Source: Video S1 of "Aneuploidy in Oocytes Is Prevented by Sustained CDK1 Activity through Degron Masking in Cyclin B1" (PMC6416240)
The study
The authors examine how cyclin B1 levels and CDK1 activity are controlled during the first meiotic division (MI) of mouse oocytes, using fluorescent reporters, morpholino (MO) knockdown and live imaging.

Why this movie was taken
To compare MI in control oocytes and in oocytes injected with a cyclin B1 MO, which partly lowers cyclin B1. Live CD1 mouse oocytes express Map7-GFP (green, microtubules) and are stained with SiR-DNA (red, chromosomes). Confocal imaging at 37°C through 15 or more z-sections, every 15 min from about 4 to 12 h after germinal vesicle breakdown (GVBD). The file joins separate clips of different oocytes, one after another, labelled from "Movie 1" to "Movie 7b"; numbers are the authors' outcome categories and letters are further examples, so time restarts with each clip. The first clip is probably the control, but the labels seen do not state treatment. No clock or scale bar is seen in the first and last frames.

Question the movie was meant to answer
How do the spindle, the chromosomes and the division of the oocyte behave through MI in each clip, and do the clips differ?

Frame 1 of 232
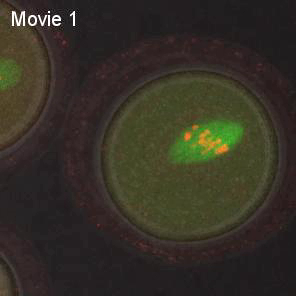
The mouse oocyte is in prometaphase of meiosis I. Map7-GFP marks a spindle that is already bipolar, while SiR-DNA shows the bivalents loosely gathered around its middle, a few still at its edge rather than in a tight plate. The cell is round with no polar body visible, so it has not divided, which fits a start about 4 h after GVBD.

Mouse oocytes are known to build this spindle without centrioles, from many microtubule-organising centres, as cyclin B1-CDK1 activity rises over several hours. Actin then moves the spindle to the cortex. Once kinetochores are attached and the checkpoint is satisfied, APC/C destroys securin and cyclin B1. Separase frees the homologous chromosomes, CDK1 activity falls, and one set leaves in a small polar body. CDK1 must then recover so that the egg arrests at metaphase II without re-forming a nucleus.

Here the spindle lies slightly off-centre, its long axis aimed toward the nearer cortex; whether it is migrating cannot be told from one frame. The surrounding shell is the zona pellucida. Partial cyclin B1 loss will test which of these steps, from alignment to division and MII entry, need the full cyclin supply. This clip is probably the control.

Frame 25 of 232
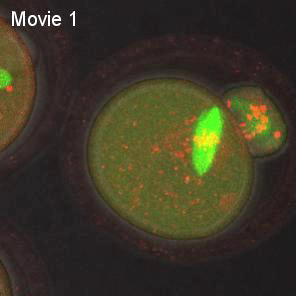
The oocyte completes meiosis I and goes straight into meiosis II. The bivalents first gather into a tighter plate while the spindle migrates along its long axis until its outer pole meets the cortex, settling the migration question. This slow phase fills more than half the interval, about 3.5 h if each frame is one 15-min step. Anaphase then comes abruptly: a single plate becomes two sets from one frame to the next, with the outer pole already pushing out the cortex, and within about 45 min the outer set lies in a polar body and the furrow has pinched the midzone to a narrow waist. Long microtubules then radiate into the egg cytoplasm, probably because CDK1 activity is low.

The egg next loses this array. About 1 h 45 min after the sets parted it has built a compact, Map7-rich bipolar spindle beside the polar body; chromosomes are first spread along it, then gather at its equator. No nucleus re-forms, so CDK1 has probably recovered, consistent with metaphase II. Chromosomes in the polar body scatter with few microtubules. This outcome fits a control. The scattered cytoplasmic SiR-DNA specks are probably dye accumulation, not lost chromosomes.

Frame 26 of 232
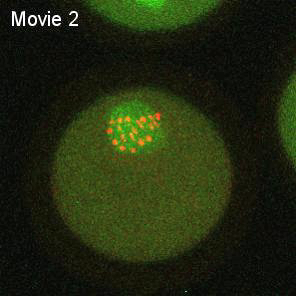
A new oocyte begins here, so nothing that differs from the last frame is a change in the first egg. This cell is in an earlier-looking prometaphase I than the first clip's opening: its microtubules form a rounded, weakly Map7-labelled mass without clear poles. Roughly 20 separate SiR-DNA bodies are spread across it, close to the 20 bivalents of a mouse oocyte, so homologues are probably still paired. No nucleus or polar body is visible.

In normal oocytes, chromosomes are known to spread over such a microtubule ball before the spindle elongates and aligns them. Less cyclin B1 could slow that step by limiting CDK1 activity, but this clip's treatment is unstated, and a bipolar spindle seen end-on could also look round. Map7 brightness is a poor guide to microtubule amount between clips, since reporter expression and imaging may differ. The mass already lies off-centre, perhaps because the nucleus did. Whether it becomes bipolar and gathers its bivalents is the next test.

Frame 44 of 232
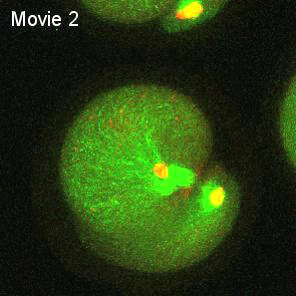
The oocyte enters anaphase I, but division goes awry and no meiosis II spindle forms. The bivalents stay spread for about 2 h, gathering only into a loose, curved band across a short, broad Map7 spindle, so the mass was, or became, bipolar. They then split into two sets within one frame (about 15 min at 15-min steps), the outer set near the cortex, and over the next half hour the cell elongates along the spindle. Separase has therefore probably acted before a tight plate formed.

The first attempt at extrusion then seems to fail: the cell rounds up, the spindle turns and moves deeper, taking the outer set away from the cortex, and its midzone bows and splits. Later a one-sided furrow cuts between the sets, making an unusually large lobe that still looks joined to the egg.

Meanwhile the chromosomes clump into two compact masses and long microtubules fill the cytoplasm. In the first egg this array gave way to an MII spindle within about two hours of anaphase; here, two and a half hours after, it is still strengthening, suggesting CDK1 stays low, as limited cyclin B1 could cause. No nucleus is evident yet, and treatment remains unstated.

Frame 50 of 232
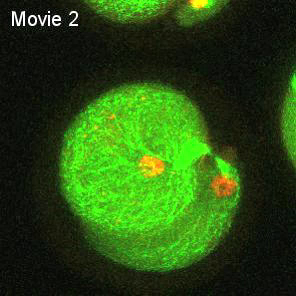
The oocyte leaves M-phase and enters an interphase-like state instead of meiosis II. Both chromosome sets swell together, about doubling in projected area over the six frames (about 90 min), mostly in the first hour, and become larger, rounder, mottled bodies; the outer one ends with a dim centre. Their peak SiR-DNA signal weakens only in the last two frames, once the swelling is nearly complete, as expected when chromatin spreads out. Nuclear envelopes are probably re-forming, though no envelope marker is present.

Long microtubules meanwhile thicken into a dense network through the egg, more weakly through the lobe. Low CDK1 activity would explain both changes, and the shared timing suggests a cell-wide signal. In other mouse oocytes, decondensed chromatin with a diffuse microtubule network after meiosis I goes with strong CDK1 inactivation and low cyclin B1 [PMC4418673]. Cyclin B1 too scarce to restore CDK1 after anaphase is a plausible cause here, but treatment is unstated. Some Map7 brightening could reflect tighter microtubule binding.

The furrow now squeezes the midzone to a thread, while the egg's chromatin moves away from its thick inner stub. The lobe's boundary is clearer, a large crescent around the egg, so cytokinesis has probably advanced beyond my earlier "still joined" reading; complete abscission cannot be confirmed.

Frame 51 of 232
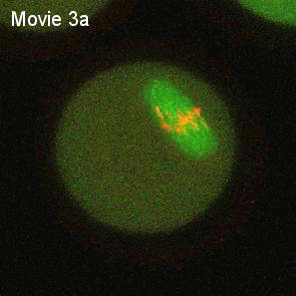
A third oocyte begins here ("Movie 3a"), so the lost microtubule network and nucleus-like masses are not a reversal in the previous egg. This cell is in late prometaphase I: Map7 marks a long, barrel-shaped bipolar spindle with broad poles, and the SiR-DNA-stained bivalents form a ragged band across its middle, several still displaced along the axis. The cell is round and no polar body is visible, so division has probably not begun. Microtubules are concentrated in the spindle, with no visible cytoplasmic array, consistent with active CDK1.

The spindle is further organised than the second oocyte's rounded mass at its opening, so if treated, this cell has enough CDK1 activity to build two poles. It lies off-centre, nearly parallel to the nearest cortex, whereas the first oocyte's spindle pointed toward it. Mouse spindles usually migrate pole-first, so this one may need to slide or turn to extrude a small polar body. Treatment remains unstated.

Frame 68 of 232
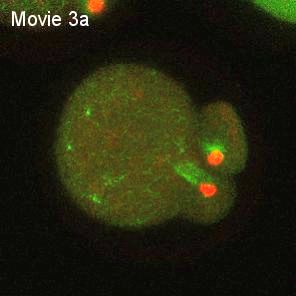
The oocyte divides with its spindle lying flat against the cortex. It never turned pole-first, as I thought it might need to. The bivalents tighten into a plate while the spindle approaches the cortex side-on, so the failure here is in orientation, not alignment. Anaphase then comes within two frames (about 30 min), and the nearby cortex furrows inward between the sets, bending the midzone into a U. Cortex bulges over both sets. Chromatin is known to promote such outgrowth through Ran-GTP and actin, so two close sets probably each induced a bulge.

The furrow then severs the bent midzone about an hour after the bulges form, and the two lobes part ways. One rounds up like a polar body and looks separated in this plane. The other flattens into the egg for about half an hour, its neck widening, then bulges out again with its chromosome set still inside and a broad connection to the egg. Whether that set will stay with the egg is undecided.

Both sets compact into balls without building an MII spindle, 2.5 h after the sets parted, while fine microtubules and Map7 foci appear in the egg cytoplasm. This resembles the second oocyte's early exit, suggesting low CDK1, but nuclear re-formation is not yet evident.

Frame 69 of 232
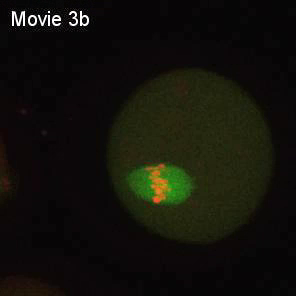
A fourth oocyte begins here ("Movie 3b"), so the intact cell and single chromosome group are not a reversal of the third oocyte's division. That clip ended with its chromatin still in compact balls, leaving nuclear re-formation unresolved.

This oocyte is in late prometaphase I, close to metaphase. Map7 marks a broad, bipolar spindle, and the SiR-DNA-stained bivalents already line up across its middle in a narrow but uneven band, with one or two at the spindle's edge stretched or displaced along the axis. Most bivalents are therefore probably under balanced pull from both poles. The cytoplasm lacks visible microtubule arrays, consistent with active CDK1.

The spindle lies well off-centre and oblique to the nearest cortex, with one pole leading, neither flat like the third oocyte's nor clearly pole-first like the first's. The shared number implies the authors saw a similar outcome, so the test is whether this spindle also ends up side-on and induces two cortical bulges. Treatment remains unstated.

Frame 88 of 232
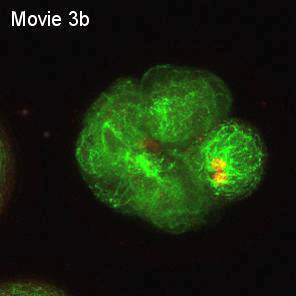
The oocyte divides in the third oocyte's pattern, but its whole cortex then turns contractile. The bivalents stay in a loose band while the spindle lengthens by about a third and one pole nears the cortex. Map7-marked asters appear in the cytoplasm about 45 min before two chromosome sets are apart, perhaps because CDK1 activity is already falling.

Within three frames (about 45 min at 15-min steps) the chromosomes separate into two compact masses, and cortex folds in between them, bending the midzone into an arch. Lobes also form far from the chromosomes. Ectopic furrowing near asters or cell-wide Rho activation at low CDK1 could explain this; the organised microtubules argue against simple degeneration.

The midzone then breaks up, and both masses come together in one small, microtubule-rich lobe, so the bulk of the egg may be left without chromosomes. Other lobes merge into broader ones. No MII spindle forms about 2 h after anaphase, although the first egg had one by then. Both masses are still compact and about as bright as just after anaphase, so nuclei have not re-formed despite the interphase-like microtubules.

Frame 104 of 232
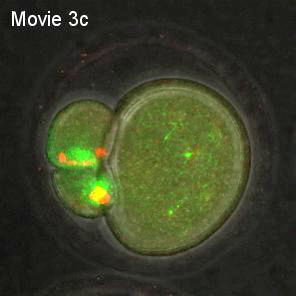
The fourth oocyte ends with no second spindle: its two chromatin masses drift apart inside their small lobe among curved microtubules, mottled but without clear nuclei.

The oocyte now shown, a fifth cell ("Movie 3c"), loses both chromosome sets from the egg. Its bivalents gather slowly from a scattered arrangement into a ragged plate, with a small body still near one pole. Meanwhile the bipolar spindle approaches the cortex obliquely, then turns until it lies flat against it.

Within one frame (about 15 min) the chromosomes separate and a furrow cuts between the sets. One set sits in a lobe, the other still in the egg just beneath the cortex. One frame later the cortex is bulging over that set too, and by the next it also lies in a lobe, leaving two small neighbouring lobes and a large egg with no visible chromatin. Two chromatin masses close to the cortex probably each drove outgrowth, as suggested for the third oocyte. The egg's surface ruffles all over as the second lobe forms, then smooths, so contraction is briefly cell-wide.

The egg now contains only Map7 foci and short microtubules, probably from cytoplasmic organising centres freed of chromosomal control as CDK1 activity falls. Under an hour has passed since anaphase, too soon to expect an MII spindle. Emptying the egg may define category 3, which could include the third oocyte.

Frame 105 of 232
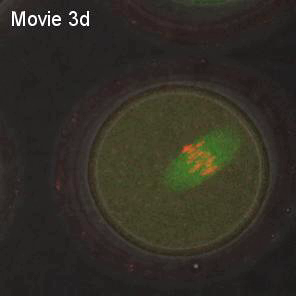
A sixth oocyte begins here ("Movie 3d"), so the single undivided cell is not a recovery of the fifth, which ended with both chromosome sets in small lobes. This oocyte is in late prometaphase I. Its spindle is already bipolar and barrel-shaped, while the SiR-DNA-stained bivalents occupy a broad, staggered band across its middle. Several look drawn out along the spindle axis, as expected if homologues are pulled toward opposite poles while still linked. Microtubules are confined to the spindle, consistent with active CDK1.

The spindle lies off-centre and points nearly pole-first at the nearest cortex, with its leading pole already close. That resembles the first oocyte's opening more than the third's flat spindle. If category 3 means both sets are expelled after side-on division, this spindle should turn as the fifth's did; if it stays pole-first, orientation at this stage does not explain the outcome. Treatment remains unstated.

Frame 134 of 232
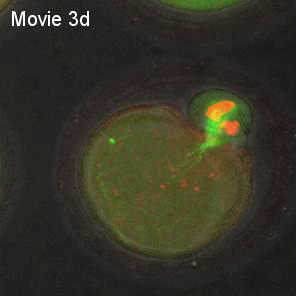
The oocyte expels both chromosome sets, leaving no visible chromosome mass in the egg. For most of the interval, about 6.5 h at 15-min steps, it stays in M-phase. In the first hour the bivalents tighten into a narrower plate while the spindle creeps toward the cortex. Alignment is then partly lost: over the next few hours the spindle shortens by about a third and the bivalents draw out along its axis, so the plate becomes nearly twice as broad as at its tightest. Homologues are probably still linked but under strong tension. Out-of-plane tilt could explain some of the shortening, though not the chromosome stretching.

Late in this phase, within about an hour, the spindle swings from pole-first to oblique, so its starting orientation does not predict outcome. The sets then separate within one frame, and the two after that bring both out of the egg: one set enters a bulge at once, while the other lies beneath the cortex, reaches a pale bulge beside it and ends against the first. Both probably lay close enough to induce cortical outgrowth. Map7-rich microtubules, perhaps midzone remnants, extend through the neck into the egg.

Both sets are compact, with no MII spindle or clear nuclei, but only half an hour has passed since anaphase. Emptying the egg now looks more likely to define category 3, but two clearly separate lobes are not required.

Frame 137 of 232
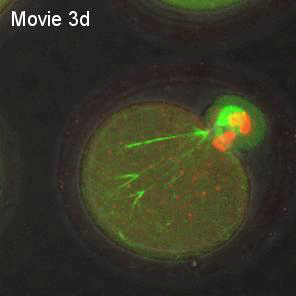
The oocyte seals off its chromosomes, and the egg left without them builds a microtubule array that cannot become a normal MII spindle. The Map7-rich midzone running through the neck thins and breaks within the first frame or two, leaving a stub at the egg cortex and dense microtubules beside the two sets. This suggests cytokinesis has advanced, though complete abscission is not resolved.

The array grows from both ends. Fine fibres fan from the stub into the egg, while a Map7 focus on the far side sends out a thick bundle that reaches the stub's fibres within about half an hour. Other deep foci then extend bundles and shift toward the stub, as if linked to it and drawn in by motors. The foci are probably cytoplasmic organising centres. Low CDK1 activity probably favours this growth, while no visible chromatin remains to concentrate assembly through Ran-GTP. The missing MII spindle here is therefore weak evidence about CDK1 recovery, all the more so about 75 min after anaphase, before the first egg had built one.

The expelled sets swing apart, then come back together, still compact and without clear nuclei. One now lies against the egg boundary, so they may occupy two overlapping compartments.

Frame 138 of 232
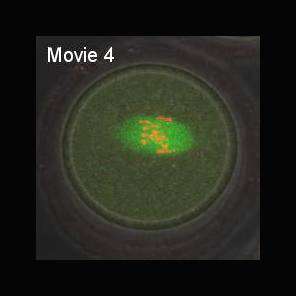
A seventh oocyte begins here ("Movie 4"), so the single spindle is not a recovery of the sixth cell, whose chromosomes ended outside the main egg, still compact and without clear nuclei. This oocyte is in prometaphase I. Map7 marks an elongated bipolar spindle with broad, rounded ends, while the SiR-DNA-stained bivalents form a loose, slanted band across its middle. At least one lies at the spindle's outer edge, drawn out along the axis, so congression is probably incomplete. The cytoplasm has no visible microtubule arrays, consistent with active CDK1.

The spindle is only modestly off-centre, with cytoplasm still separating both poles from the cortex, so most of any migration probably lies ahead. Nothing yet sets this cell apart from the category 3 openings. The new number implies a different outcome, which probably depends on later steps: alignment, migration, anaphase or CDK1 recovery. Treatment remains unstated.

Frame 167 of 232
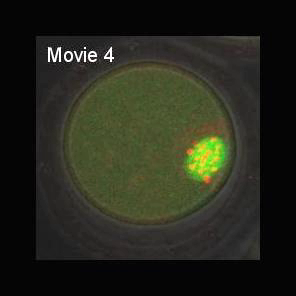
The oocyte finishes migration but, after 29 frames (about 7 h at 15-min steps), shows no division and probably remains in metaphase I. The spindle covers about two thirds of its way to the nearest cortex in the first hour, pole-first, and the rest more slowly over the next two or more hours. The bivalents form a compact plate only after about 2.5 h, and single bodies still stray toward the cortical pole later. The first egg had reached anaphase about halfway through a similar interval; here APC/C probably never becomes active enough to free the homologues. A persistent checkpoint signal from stray bivalents is one explanation. The confined Map7-marked microtubules and unfurrowed cortex are consistent with sustained CDK1 activity.

Late in the interval, within about an hour, the spindle tilts and appears to lose a third of its length, becoming nearly round, with separate chromosome bodies spread across it. A turn toward end-on would show the plate face-on, and the chromosome disc matches the earlier plate's width in both directions. True shortening with loss of alignment is also possible, since a few chromosomes lie toward the cortical pole beforehand. Anaphase along the viewing axis cannot be excluded, but no polar body is visible.

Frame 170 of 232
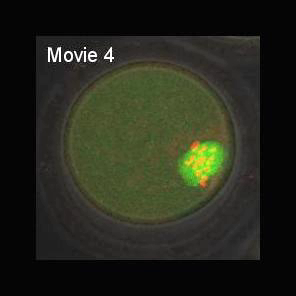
The oocyte remains in metaphase I, and its spindle turns back partway toward a side view over three frames (about 45 min). The SiR-DNA-stained bivalents, spread across most of the Map7 mass before, draw into one broad, slanted band with chromosome-poor spindle regions opening on either side. This favours my end-on explanation over lost alignment, and a single band makes anaphase along the viewing axis unlikely. The spindle still looks only about two thirds as long as it did side-on, so some real shortening remains possible. Clusters of bivalents sit at both edges of the plate, just outside the brightest microtubules, so the plate is not perfectly compact.

The spindle still lies beside the cortex, its axis now oblique, perhaps pivoting on its cortical actin attachment. With no furrow, polar body or cytoplasmic microtubule array, CDK1 probably stays high and APC/C too weakly active to free the homologues. The clip has now run about 8 h, roughly the whole filming window, so MI arrest probably defines category 4; its cause and this cell's treatment remain unknown.

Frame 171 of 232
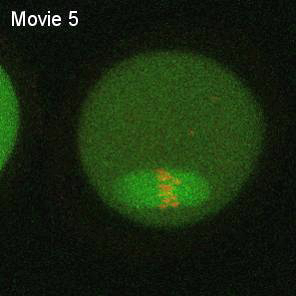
An eighth oocyte begins here ("Movie 5"), so its well-formed plate is not the previous cell finally realigning; that clip closed without a visible division, still probably in metaphase I. This oocyte is in late prometaphase or early metaphase I. Map7 marks a long bipolar spindle spanning about half the cell's width, while the SiR-DNA-stained bivalents form a narrow but staggered band at its equator, so most have probably congressed. The cell is round, with no polar body or cytoplasmic microtubule array visible, consistent with active CDK1.

The spindle already lies off-centre and broadside to its nearest cortex, with one end close to the cell's edge. The third oocyte opened similarly and divided flat, but the sixth showed that starting orientation does not predict outcome, so this spindle could still turn or slide pole-first. The neighbouring oocyte's much stronger diffuse Map7 signal shows that reporter level varies between cells, supporting my caution about comparing brightness. The new number implies another outcome; treatment remains unstated.

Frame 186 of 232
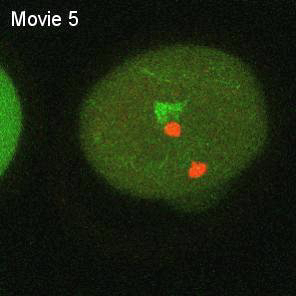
The oocyte pushes out both chromosome sets, then takes at least one back. The bivalents tighten into a plate as the spindle, never turning pole-first, settles flat against the cortex. Within the next two frames (about 30 min at 15-min steps) the sets separate into two neighbouring bulges with the midzone arched between them, as in category 3. Each set probably induced its own outgrowth.

The bulges enlarge for about half an hour and the arch thins at its crown. As the midzone parts there, one bulge is lost into the egg's rounding outline. Its neck probably stayed open, so cytokinesis failed there and cortical tension drew its contents back. In other mouse oocytes, a protrusion recedes when its spindle collapses before extrusion is complete [PMC6168559], so loss of midzone support may also contribute. That set then moves deep into the egg behind a Map7-rich midzone remnant. The other set leaves the centre of its lobe and overlaps the egg outline beside a dim remnant, so it too may be returning, though this projection cannot show whether it is inside the egg.

Both sets stay compact, without an MII spindle or nuclei, while fine cytoplasmic microtubules appear, suggesting low CDK1. Unlike the emptied eggs, this egg probably retains chromatin, and the first egg had a new spindle by this delay, so the missing spindle points more strongly to poor CDK1 recovery.

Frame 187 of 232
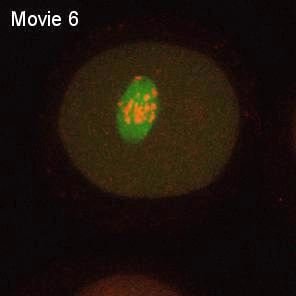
A ninth oocyte begins here ("Movie 6"), so the single spindle is not a recovery of the eighth, which ended with two compact chromosome sets, no MII spindle, and reabsorption of one set unresolved. This oocyte is in prometaphase I. Map7 marks an oval, bipolar spindle, with the SiR-DNA-stained bivalents in a broad band across its middle. Many are drawn out along the spindle axis, as expected if homologues are pulled toward opposite poles while still linked.

Congression is incomplete: a few bodies trail toward one pole, another sits at the spindle's side, and a small one lies at the pole itself. That last one is probably an unaligned bivalent, which could help keep the checkpoint active, though a dye speck cannot be excluded.

The absence of cytoplasmic microtubule arrays is consistent with active CDK1. The spindle is modestly off-centre, its nearer pole leading toward the cortex but still separated from it. Nothing yet predicts a new outcome, and treatment remains unstated.

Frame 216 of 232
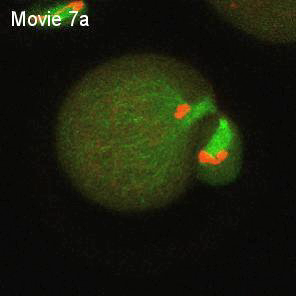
The ninth oocyte divides its cytoplasm without separating its chromosomes. Over about 90 min its bivalents gather into a tight plate while the spindle shortens and migrates pole-first. Map7 asters then appear in the cytoplasm while the chromosomes are still one mass. The leading pole pushes out a narrow protrusion, the spindle's microtubules fade, and within another hour the single chromatin mass is drawn out as an unbroken streak through the neck. The egg also shrinks in outline by about a third, so its whole cortex may be contracting or its health failing. In other mouse oocytes, CDK1 inactivation while securin remains produces just this: protrusion with chromosomes trapped in the furrow [PMC6168559]. CDK1 probably falls here before separase is freed, which scarce cyclin B1 could allow.

A tenth oocyte ("Movie 7a") then divides more normally, although no tight plate is seen. For about 2.5 h its bivalents stay staggered along a pole-first spindle near the cortex, a few straying to the cortical pole and only partly regrouping. They then separate into two sets within one frame, and the outer set lies in a bulge by the next. The furrow splits the midzone into two stubs, both sets compact, and long microtubules fill the egg. The first egg passed through this low-CDK1-like state before MII; this clip stops about 90 min after anaphase, before a spindle could be expected.

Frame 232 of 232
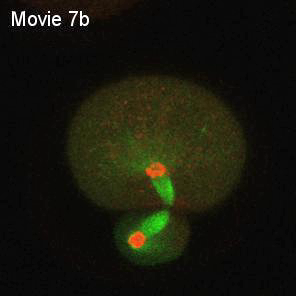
The last oocyte ("Movie 7b") starts anaphase I from a poorly formed plate, yet segregates cleanly at this resolution. Its bivalents begin strung out over much of the Map7 spindle, many drawn out along the axis, and gather only partly while the spindle moves pole-first to the cortex. A few still sit toward each pole just before division. Within the next three frames (about 45 min at 15-min steps), two compact sets separate, the furrow pinches the midzone almost through, and a fairly large polar body forms without visible lagging chromosomes.

Stretched bivalents may already be attached to both poles, letting APC/C activate without tight alignment. Low cyclin B1 could also bring CDK1 below the exit threshold early. Loose alignment before an otherwise orderly division, shared with 7a, probably defines category 7, though errors in chromosome number would be invisible here.

Both clips stop before showing MII spindles or nuclei, so CDK1 recovery remains untested. Across clips, alignment, spindle orientation, cytokinesis and MII entry fail in different combinations; treatment is never stated.

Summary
The mouse oocyte must align its paired chromosomes, bring the spindle to the cortex, separate homologues and discard one set in a small polar body. It must then restore CDK1 activity for meiosis II. APC/C-driven loss of cyclin B1 is known to link anaphase with falling CDK1. Times assume 15 min per frame and restart with each clip.

The Movie 1 oocyte completes this sequence: about 3.5 h of alignment and pole-first migration, chromosome separation within about 15 min, then a new spindle by about 5.5 h. The Movie 2 oocyte divides abnormally, and its chromatin decondenses over the last 90 min. Movies 3a–3d place both sets in lobes or draw them there, emptying at least 3c and 3d of visible chromatin; one lobe in 3a sinks back for half an hour and re-forms. Movie 4 shows no division over about 8 h. In Movie 5 at least one expelled set returns. In Movie 6 the chromatin never separates and is stretched through a neck. Movies 7a and 7b segregate two sets after loose alignment. Low CDK1 probably explains the post-anaphase microtubule arrays.

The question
The movie answers partly. The clips clearly differ: normal MI with a meiosis II spindle (frames 1–25), abnormal division with interphase-like chromatin (26–50), expulsion of both sets (51–137, least certain in 3a and 3b), probable metaphase I arrest (138–170), reabsorption (171–186), division without chromosome separation (187–199) and loosely aligned but otherwise orderly division (200–232). Bipolar spindles form throughout, so the visible failures lie mainly in alignment, orientation, anaphase, cytokinesis and meiosis II entry.

The movie cannot tie these failures to cyclin B1: treatment is unstated, neither cyclin B1 nor CDK1 is measured, and selected examples give no frequencies. The Movie 1 egg needs about 1 h 45 min after anaphase to build its new spindle. Only Movies 2, 3a, 3b and 5 run longer than that after anaphase without one; 3c, 3d, 7a and 7b stop too early to judge.

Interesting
1. Movie 6 forms cytoplasmic asters and a polar protrusion while its chromosomes are still one mass, then pulls that mass through the neck. Other mouse oocytes do this when CDK1 is inactivated with securin still present [PMC6168559]. CDK1 may fall before separase is freed. In 3b asters also come before separation, about 45 min ahead. The order is clear; the cause is moderately sure. Test with securin, separase and CDK1 sensors in one cell, or by restoring cyclin B1.

2. Side-on spindles in 3a, 3c and 5 precede two cortical bulges, and the 3d spindle swings from pole-first to oblique before expulsion. Two chromatin masses near the cortex may each induce outgrowth, so orientation just before anaphase may matter more than starting orientation. Moderately sure. Test with F-actin and myosin imaging, Ran inhibition, or deliberate spindle rotation.

3. In the apparently emptied 3d egg, microtubule bundles grow from scattered foci as well as from a midzone stub, link up, and some foci move toward the stub (134–137); 3c has shorter ones. Cytoplasmic organising centres may be released when chromatin leaves and CDK1 falls. The growth is clear; the cause is uncertain. Test by removing the chromosomes and spindle with CDK1 activity held high or low, imaging pericentrin and a CDK1 sensor.

4. In 7b, anaphase starts with some bivalents off the equator, yet no laggards are visible. Attachment may suffice without tight alignment, or CDK1 may fall early. Low confidence. Test with Mad2 and securin reporters, cold-stable attachment assays and chromosome counts.

